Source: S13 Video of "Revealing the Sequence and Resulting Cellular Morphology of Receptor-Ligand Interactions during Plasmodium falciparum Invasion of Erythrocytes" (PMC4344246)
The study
The authors film live P. falciparum merozoites, the parasite stage that infects red blood cells, as they meet human erythrocytes. They block individual receptor-ligand interactions and compare how parasites and host cells behave.

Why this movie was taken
It belongs to the calcium imaging part, with no invasion blocker mentioned. Erythrocytes were loaded with Fluo-4 AM, a calcium-sensitive dye (green, brighter when calcium rises), and washed; magnet-purified late schizonts of strain W2mef, not themselves loaded with dye, were then added. Filming was at 37°C; alternating brightfield and fluorescence images were recorded once a schizont ruptured. Left panel: brightfield. Right panel: apparently Fluo-4 in green over brightfield (the layout is not described). The caption gives 0.5 fps, about 2 s between frames. Printed clocks run from 0.00 to 132.00 s (left) and 1.66 to 133.66 s (right), so paired panels are not simultaneous. Scale not stated.

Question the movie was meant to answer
Does the Fluo-4 signal change while merozoites interact with erythrocytes, and if so, when, where and for how long?

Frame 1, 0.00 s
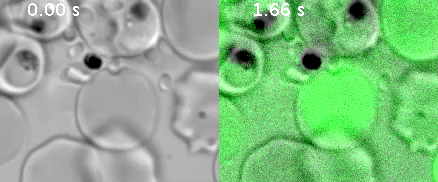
A schizont has just released its merozoites beside Fluo-4-loaded erythrocytes. Its dense hemozoin, the crystallised waste of haemoglobin digestion, is left as a compact dark remnant, and small bodies that are probably merozoites lie around it. At least one touches the upper edge of the central erythrocyte, where the membrane is slightly notched, so contact has probably begun; a single frame cannot show whether the parasite is attached or pointing its apex at the cell.

From other work, a merozoite first binds and deforms the host membrane, then reorients. Rh5 engages basigin, and AMA1 binding to RON2, which the parasite inserts into the host, forms the tight junction it passes through within tens of seconds. The erythrocyte often then crenates into an echinocyte. Calcium signals at the contact have been linked to the Rh5–basigin step, and this movie asks when and where one appears.

The central erythrocyte is already brightly and fairly evenly fluorescent, with no distinct focus at the contact. That could mean high dye loading or calcium that has already risen, and near-saturated display could mask a further increase. Dimmer neighbours, including other hemozoin-containing infected cells, probably came with the unloaded schizont preparation. The central cell is still smooth and round, whereas a neighbour is already crenated, from an unknown cause.

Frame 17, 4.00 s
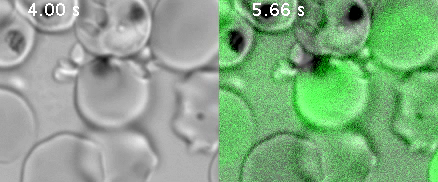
The central erythrocyte is being strongly deformed at its parasite-facing side, which fits the early, pre-invasion phase when attached merozoites pull and wrap the host membrane. By 2 s its upper margin is irregular, with small bodies, probably merozoites, along it. By 4 s the cell has been drawn toward the infected cell above, largely clearing the cells below, and its outline is smaller and rounder. The smaller outline probably reflects tilting or folding rather than lost volume. The hemozoin remnant now lies against or overlaps the indented margin, so the dark patch there is not necessarily an invagination. Several bodies cluster at the contact, but none is visibly entering.

Fluo-4 shows no rise or focus at the contact. The central cell dims, most beside the remnant, but an upper neighbour and the surroundings dim too, suggesting bleaching or focus rather than falling calcium, with pigment shading adding a local deficit. Deformation is therefore under way without a detectable calcium signal, although a small one could be hidden by the bright baseline.

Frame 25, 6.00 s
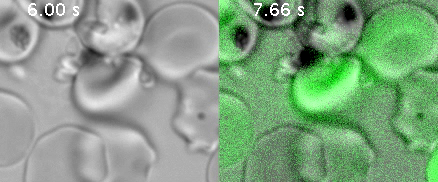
The central erythrocyte is still being strongly deformed: within about 2 s it goes from a rounded face to a folded or steeply tilted cup, its hollow facing the merozoite cluster. Its membrane and spectrin skeleton bend easily, so pull from attached merozoites is the likely cause, although contact with the shifting infected cell may also tilt it. Small bodies, probably merozoites, remain at both ends of the contact, and none is visibly entering. The hemozoin remnant now sits outside the margin, supporting the view that the earlier dark patch was overlap rather than an invagination. The upper-right erythrocyte also moves toward the cluster and shows its central dimple, so the disturbance involves more than one host cell.

The bright crescent along the far rim, away from the parasites, is not a calcium wave: the brightfield highlight there pushes the overlay to its ceiling. With the brightfield contribution set aside, Fluo-4 is strong across the bent cell, as a thicker light path would give, and no calcium focus stands out at the contact. Because part of the cell is clipped, a small focus could still be hidden.

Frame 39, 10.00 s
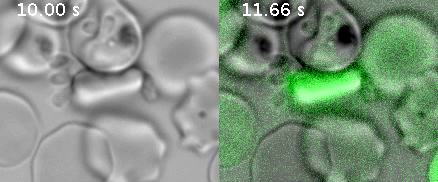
The central erythrocyte has swung nearly edge-on beneath the infected cell, and its folding has eased. At 8 s its parasite-facing margin still carries a notch beside a rounded lobe. By 10 s it is a straight slab about as long as a disc is wide, so the cup was probably elastic bending plus tilt, with the spectrin skeleton springing back as merozoite pull or contact shifted. About three oval bodies, probably merozoites, sit at or near one end and one or two at the other. None is visibly entering, and the apex of each cannot be told.

The dark patch at the contact has faded, with ovals now resolved nearby. At 7.66 s it was still compact and dark enough to blot out Fluo-4, so it was most likely the hemozoin remnant drifting out of focus beside the merozoites it came with.

Fluo-4 looks intense across the slab, but edge-on viewing lengthens the light path through dye-filled cytosol, and about a third of the cell is at the display ceiling at 11.66 s. With no focus at either merozoite contact, a calcium rise is neither shown nor excluded.

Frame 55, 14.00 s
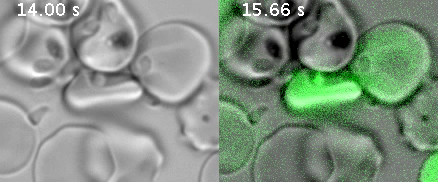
Merozoites now engage at least two erythrocytes, and the central cell shows the first candidate calcium focus at a parasite contact. At 12 s this slab-like cell has a small notch in its margin facing the infected cell. By 14 s it has tilted and an oval body, probably a merozoite, lies at about that site. Fluo-4 shows a compact bright spot there at 15.66 s. At 13.66 s there is only a broad brightening centred on the notch, so the signal may have started slightly earlier than the spot can be resolved. The spot remains when the brightfield brightness beneath it is discounted, so the parasite's own highlight does not explain it. Because the merozoites were not dye-loaded, local host calcium entry, or dye-containing host cytosol reaching the parasite, could. A folded membrane could still add path length, so the spot must persist or spread to be convincing.

The upper-right erythrocyte has an oval body at its edge at 12 s that overlaps its near side by 14 s, with creases running from it, consistent with attachment and membrane pulling. Its Fluo-4 shows no matching focus; its sharper outline suggests refocusing. Entry cannot be told from overlap.

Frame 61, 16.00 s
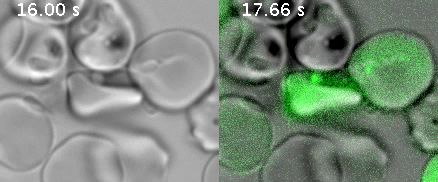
A second candidate calcium focus now appears, this time where a merozoite engages the upper-right erythrocyte, while the first persists. At 16 s the upper-right cell is drawn to a blunt point toward the cluster, and membrane creases converge on the oval body, so the merozoite is probably still pulling and wrapping the membrane. At 17.66 s a small Fluo-4 spot lies at about that site, absent at 15.66 s. It stands out from the paler crease in the overlay, so folding alone explains it less well. The rest of the cell does not brighten, so any calcium rise is local.

The central cell flares into a wedge, yet its spot stays with the oval body at the contact, strengthening the case for a parasite-linked signal. Free calcium should spread quickly through cytosol, so a lasting focus suggests continuing entry or dye trapped at or inside the parasite. Rh5–basigin engagement is a plausible trigger, but these frames cannot identify it, and neither parasite is clearly entering.

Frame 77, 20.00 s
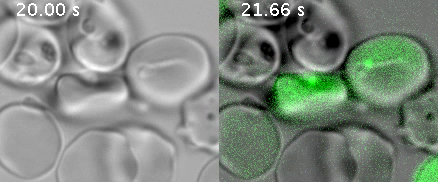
Both candidate calcium foci persist, and the one on the upper-right erythrocyte becomes more compact as that cell's deformation eases. Its blunt point relaxes into a smooth oval and its converging creases merge into one long fold. The Fluo-4 spot at the fold's parasite end is only slightly brighter against its surroundings at 21.66 s than at 17.66 s, with both partly clipped, but it holds that level while the rest of the cell dims by about a tenth, so it gains relative to its host. The central cell's focus has now lasted about 6 s. It stays at the contact while the wedge shortens into a slab with a trough, and it lies over dark brightfield beside a pale body, probably the merozoite, so a highlight explains it poorly.

This order, strong deformation first and then a local signal as pulling eases, fits merozoites moving from surface wrapping to tight apical attachment. Calcium may be entering at that contact, or dye may be held at or inside the parasite; Fluo-4 intensity alone cannot separate these. Neither host cell brightens throughout. The upper-right cell's brighter half follows its fold, so it probably reflects thickness. Entry is not yet evident.

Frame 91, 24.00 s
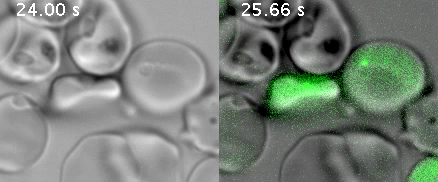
Both engaged erythrocytes are springing back toward resting shape while local Fluo-4 signals remain, supporting a move from membrane wrapping to quieter, tighter attachment. The upper-right cell rounds up as its long fold fades, leaving a small ring-like body, probably the merozoite, at the fold's former end. Its Fluo-4 spot persists at or just beside that body, now for about 8 s. With the crease nearly gone, membrane folding cannot easily explain it. Whether the parasite is on or inside the cell remains unclear.

The central cell takes the dumbbell profile of a biconcave disc seen edge-on. Its focus is compact at 23.66 s but becomes a broader bright zone across the waist at 25.66 s. Calcium spreading is possible, but tilt, defocus and the brighter waist in the overlay could produce the same change.

An oval body, possibly another merozoite, lies beside the lower-left erythrocyte at 22 s and at its indented rim by 24 s. No Fluo-4 focus appears there, so contact alone may be insufficient.

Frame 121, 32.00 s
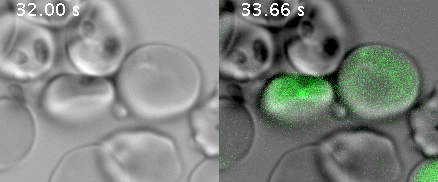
Both parasite-linked Fluo-4 foci persist, and the one on the upper-right erythrocyte weakens mainly in step with its host. Its contrast roughly halves between 25.66 s and 33.66 s, but the whole cell dims by about a sixth over the same time, and a small spot still stands out at 33.66 s, about 16 s after onset. Some of the loss may be calcium cleared by diffusion, buffering and the host's calcium pump; bleaching accounts for part. The ring-like body blurs as the cell rounds up, so the parasite may also be leaving focus, and entry is unproven.

The central erythrocyte rolls from edge-on to oblique and its general signal falls, as a shorter light path would predict. Its focus is compact again, so the broad zone at 25.66 s was probably tilt or defocus rather than spreading calcium. Lasting about 18 s, it fits continuing entry or dye held at or in a parasite.

The lower-left erythrocyte's rim indentation smooths out without a focus, suggesting an unproductive contact. The lower, dye-poor neighbour shows a small dark pit and a crease at the end of its fold by 32 s, possibly another contact. Neither engaged cell has crenated.

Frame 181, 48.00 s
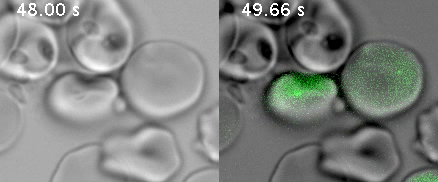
The central erythrocyte keeps its local Fluo-4 signal, and a small lens-like body comes into view at the same spot as the cell deforms again. The focus is compact through 39.66 s, smeared at 41.66 s as if moving, lies in one lobe at 43.66 s, then returns toward the middle by 49.66 s. In brightfield a small pale outline with a dark edge, about the size of a merozoite, appears in that lobe at 42 s and lies with the focus through 48 s. Meanwhile the margin facing the infected cell becomes notched. Renewed merozoite pulling or rolling of the cell could do this. A signal that travels with a small body for over 30 s fits dye held at or in a parasite, or prolonged calcium entry, although the outline could still be a membrane pocket; no passage through the membrane is visible.

The upper-right erythrocyte's spot holds through 37.66 s and is lost between 39.66 and 41.66 s, so its signal lasted a little over 20 s. This late drop is faster than the cell's own dimming. Its general signal declines steadily, probably through bleaching, with no cell-wide calcium rise.

The lower, dye-poor erythrocyte puckers strongly at 36-40 s, with creases meeting near its fold, eases by 44 s and is drawn narrow at that end by 46-48 s, so a merozoite may be pulling on it. A small body between the two loaded cells stays outside without a focus. Neither dye-loaded cell has crenated.

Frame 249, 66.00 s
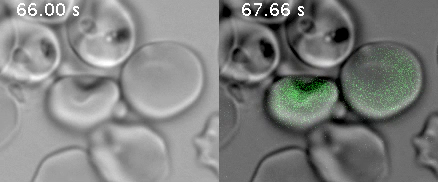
The central erythrocyte's local Fluo-4 signal weakens along with the rest of the cell while its body stays smooth and settles into a shallow cup. The focus is compact at 51.66 s, weaker by 57.66 s, diffuse at 61.66 s, clearer again at 63.66 s and hard to pick out by eye at 67.66 s. Relative to the cell's own fading signal it changes little, however, and the brightest point stays at the same place beside the small curved crease. Fading therefore reflects mostly bleaching, plus grain and shifts of focus, and does not show that calcium entry has ended. A local signal this stable, now about 50 s old, fits dye held at or in a parasite or membrane pocket, or continued slow entry.

The deepening V-shaped hollow faces the infected cell and may be the disc's own dimple seen obliquely, rather than renewed pulling.

The upper-right erythrocyte intermittently shows a small pale body near its former contact, without a Fluo-4 focus. It may be the merozoite, on or inside the cell. The lower, dye-poor cell stays folded and shows a dark pit with short creases at the fold's end by 64-66 s. The body between the two loaded cells stays outside, and neither of these has crenated.

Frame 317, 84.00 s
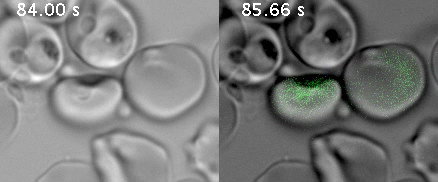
The lower, dye-poor erythrocyte is now the most strongly deformed: by 72 s its fold has opened into a deep cleft at the margin, with creases and a small rounded body between the two lobes. The cleft lasts through 80 s and partly closes by 82-84 s. A merozoite pulling the membrane around itself would look like this, though bending against another cell could also fold it; with so little dye its calcium cannot be read.

Both loaded, parasite-contacted erythrocytes are mechanically quiet. The central cell stays a smooth cup, its V-shaped hollow easing into a shallower trough. Its small curved crease comes and goes, perhaps a membrane fold or the edge of a parasite. Fluo-4 looks grainy in single frames, but averaged over several it still peaks at that crease up to about 84 s, at about the same strength relative to the cell as 20 s earlier. Nothing has restarted; the old local signal is persisting, although the cup's thickness may contribute to it now.

The upper-right cell repeatedly shows a small pale body and short crease near its former contact, with a brief notch at 74 s. Either a merozoite remains on or inside it, or the membrane there is still folded; entry is unproven. Its Fluo-4 becomes weighted toward the far side, probably through tilt, thickness and bleaching, since nothing brightens. Neither dye-loaded cell has crenated, so any echinocytosis is delayed or absent.

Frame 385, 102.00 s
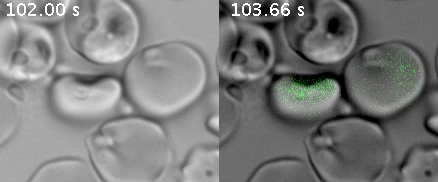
The lower, dye-poor erythrocyte goes through a further fold-and-recover cycle, which strengthens the case that a merozoite is engaging it. Its cleft, already deep in the previous 15 s, re-sharpens at 86 s, and by 90 s the cell has opened into a broad disc. The creases tighten again around 94-96 s and then soften. A small pale body remains at the former fold through 102 s. The upper-right cell also deformed and then relaxed around a small body, so merozoite pulling followed by spectrin recoil is likely, though rolling or contact with another cell could also fold it. The body may be attached, internal or just a residual membrane pocket, and little dye means its calcium cannot be read.

The central cup barely changes. Its curved crease comes and goes, and Fluo-4 there can no longer be separated from the rest of the cup, whose own signal is now weak. The upper-right cell keeps its pale body and crease as its signal dims further, probably through bleaching. Calcium therefore shows no detectable second rise in either loaded cell, and both remain uncrenated over a minute after their foci first appeared.

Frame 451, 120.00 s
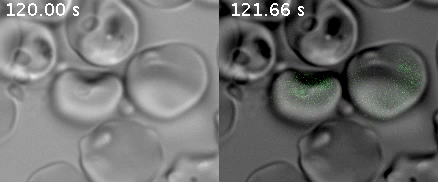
The lower, dye-poor erythrocyte finishes recovering around its small body, which makes a retained merozoite more likely than the residual membrane pocket I allowed earlier. The radiating creases are still sharp at 104 s but mostly gone by 108-110 s. They leave a compact oval that stays within the cell's outline through 120 s, turning or changing its apparent length, while the margin smooths. Released membrane tension around a parasite that has entered would look like this, but so would one lying on the upper surface, and no passage through the membrane was seen.

The upper-right erythrocyte develops a broad trough from 114 s, darkest at 118-120 s. It lies away from the old contact crease and Fluo-4 is weaker over it, so it is probably the thin dimple of a tilting disc.

The central cup's Fluo-4 stays slightly concentrated near its crease from about 112 to 120 s. This shows only because the rest of the cell has become so dim; the concentration itself is no stronger than before, so calcium has not visibly risen again. Both loaded cells remain uncrenated about 100 s after their foci appeared.

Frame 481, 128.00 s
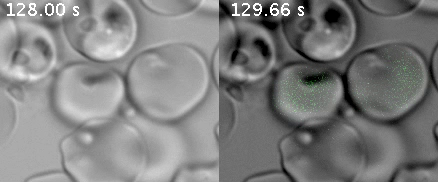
The loaded erythrocytes are now rolling and settling as intact discs, with no new calcium signal. In the central cell the parasite-facing hollow becomes enclosed by a smooth, convex margin at 128 s, leaving a dark depression inside the outline. This supports my reading of the hollow as the disc's own dimple rather than sustained merozoite pulling. Its curved crease disappears as Fluo-4 spreads evenly. A fold or cup edge would vanish like this when the cell turns face-on, but a small parasite could equally be carried out of focus, so the loss does not settle what the crease was.

The trough in the upper-right cell sweeps to the opposite margin by 124 s and fades by 128 s, as expected of a turning disc. Its small crease persists at the old contact while Fluo-4 stays weighted to the far side, without a focus.

The lower, dye-poor cell shifts sideways as an out-of-focus erythrocyte slides into overlap with it. Its small body travels along and turns from elongated to round, so it is attached or internal, not free debris. That cell's edge is gently wavy, too slight to call crenation; neither loaded cell has crenated.

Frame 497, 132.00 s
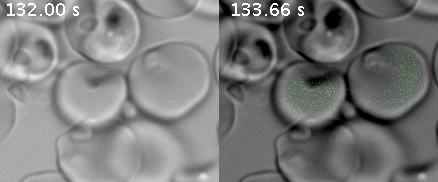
The parasite contacts stay mechanically quiet to the end, and a small ring-like body reappears at the upper-right erythrocyte's old contact. The crease there bows into an arc at 130 s and resolves by 132 s into a pale outline just inside the margin, like the body seen at 24 s. This favours a retained merozoite over a residual fold alone, though rolling could reshape a fold, and attached and internal still look alike. Fluo-4 stays weighted to the far side, with no focus at the body.

The lower, dye-poor cell's body shifts toward the margin and turns from a round bright spot into a flattened oval as that cell slides, so it may lie on the surface near the rim. The central cell keeps its dimple and diffuse, speckled Fluo-4.

Overall, candidate calcium signals arose at two merozoite contacts around 16-18 s. The upper-right one lasted a little over 20 s; the central one could be followed for close to 70 s, until fading dye no longer let it be separated. Neither became cell-wide, neither loaded cell crenated, and completed invasion remains unproven.

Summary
Merozoites released beside Fluo-4-loaded erythrocytes engaged at least two of them. From 2 s the central cell was bent, folded and tipped nearly edge-on. The upper-right cell was drawn to a blunt point by 16 s, with creases converging on an oval body. Merozoite pulling and wrapping of the flexible spectrin-backed membrane is the likely cause, although the neighbouring infected cell may have contributed. Local Fluo-4 foci appeared at the central contact by 15.66 s and the upper-right contact by 17.66 s, and deformation then eased. This order fits the known step from surface wrapping to tight apical attachment, where Rh5–basigin binding is associated with a calcium spike in the erythrocyte (PMC7246332), but the receptors were not seen. The upper-right focus was lost between 39.66 and 41.66 s. The central one weakened with its host and could be followed to about 84 s, from 42 s together with a small lens-like outline. Both hosts then stayed smooth to 132 s. Small bodies remained at the upper-right contact and on a dye-poor neighbour, but no passage through a membrane was seen.

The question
The movie answers this partly. Fluo-4 does appear to change locally, at two merozoite contacts: from 15.66 s or slightly before, for close to 70 s on the central cell, and from 17.66 s for a little over 20 s on the upper-right cell. The best evidence is the onset at 13.66–17.66 s, which survives discounting the brightfield beneath it, and the end of the upper-right focus by 41.66 s, faster than its cell's own dimming. No cell-wide rise was detected: the upper-right cell's mean fell steadily from 15.66 s. In a companion movie (S14, strain 3D7), by contrast, a focus was accompanied by a more than threefold rise across the host. Clipping of the bright central cell before about 16 s, bleaching, tilt and focus limit certainty; an equally bright cell lay away from the merozoites, so high baseline signal need not reflect contact. The single dye cannot separate calcium entry from dye held at or in a parasite, and the end times may partly reflect loss of signal or focus.

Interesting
The central focus outlasted the upper-right one by more than twofold and moved with its cell and with a small outline. This could mean prolonged calcium entry or host dye trapped at or in the parasite. Confidence in the difference is moderate, in its cause low; late on, the cup's thickness may add to it. Ratiometric imaging, a calcium-insensitive cytosolic dye and calcium-free medium would separate these.

Neither loaded cell crenated by 132 s, over 110 s after its focus appeared. In S14 the flooded cell began to crenate about 10 s after its signal appeared, and elsewhere the calcium spike correlates with echinocytosis (PMC7246332). A local signal without flooding may therefore be insufficient, invasion may have failed, or crenation may come later. The absence is clear, its meaning uncertain. Longer filming with labelled merozoites and a membrane dye would relate calcium, entry and crenation.

The dye-poor neighbour folded repeatedly, puckering at 36–40 s and opening a deep cleft at 72–80 s and again at 86 s, then recovered by about 110 s around a small body that stayed with it. This suggests a slower or repeated engagement by another merozoite. Confidence is low to moderate, since rolling or contact could fold it. Fluorescent merozoites filmed in three dimensions would test this.

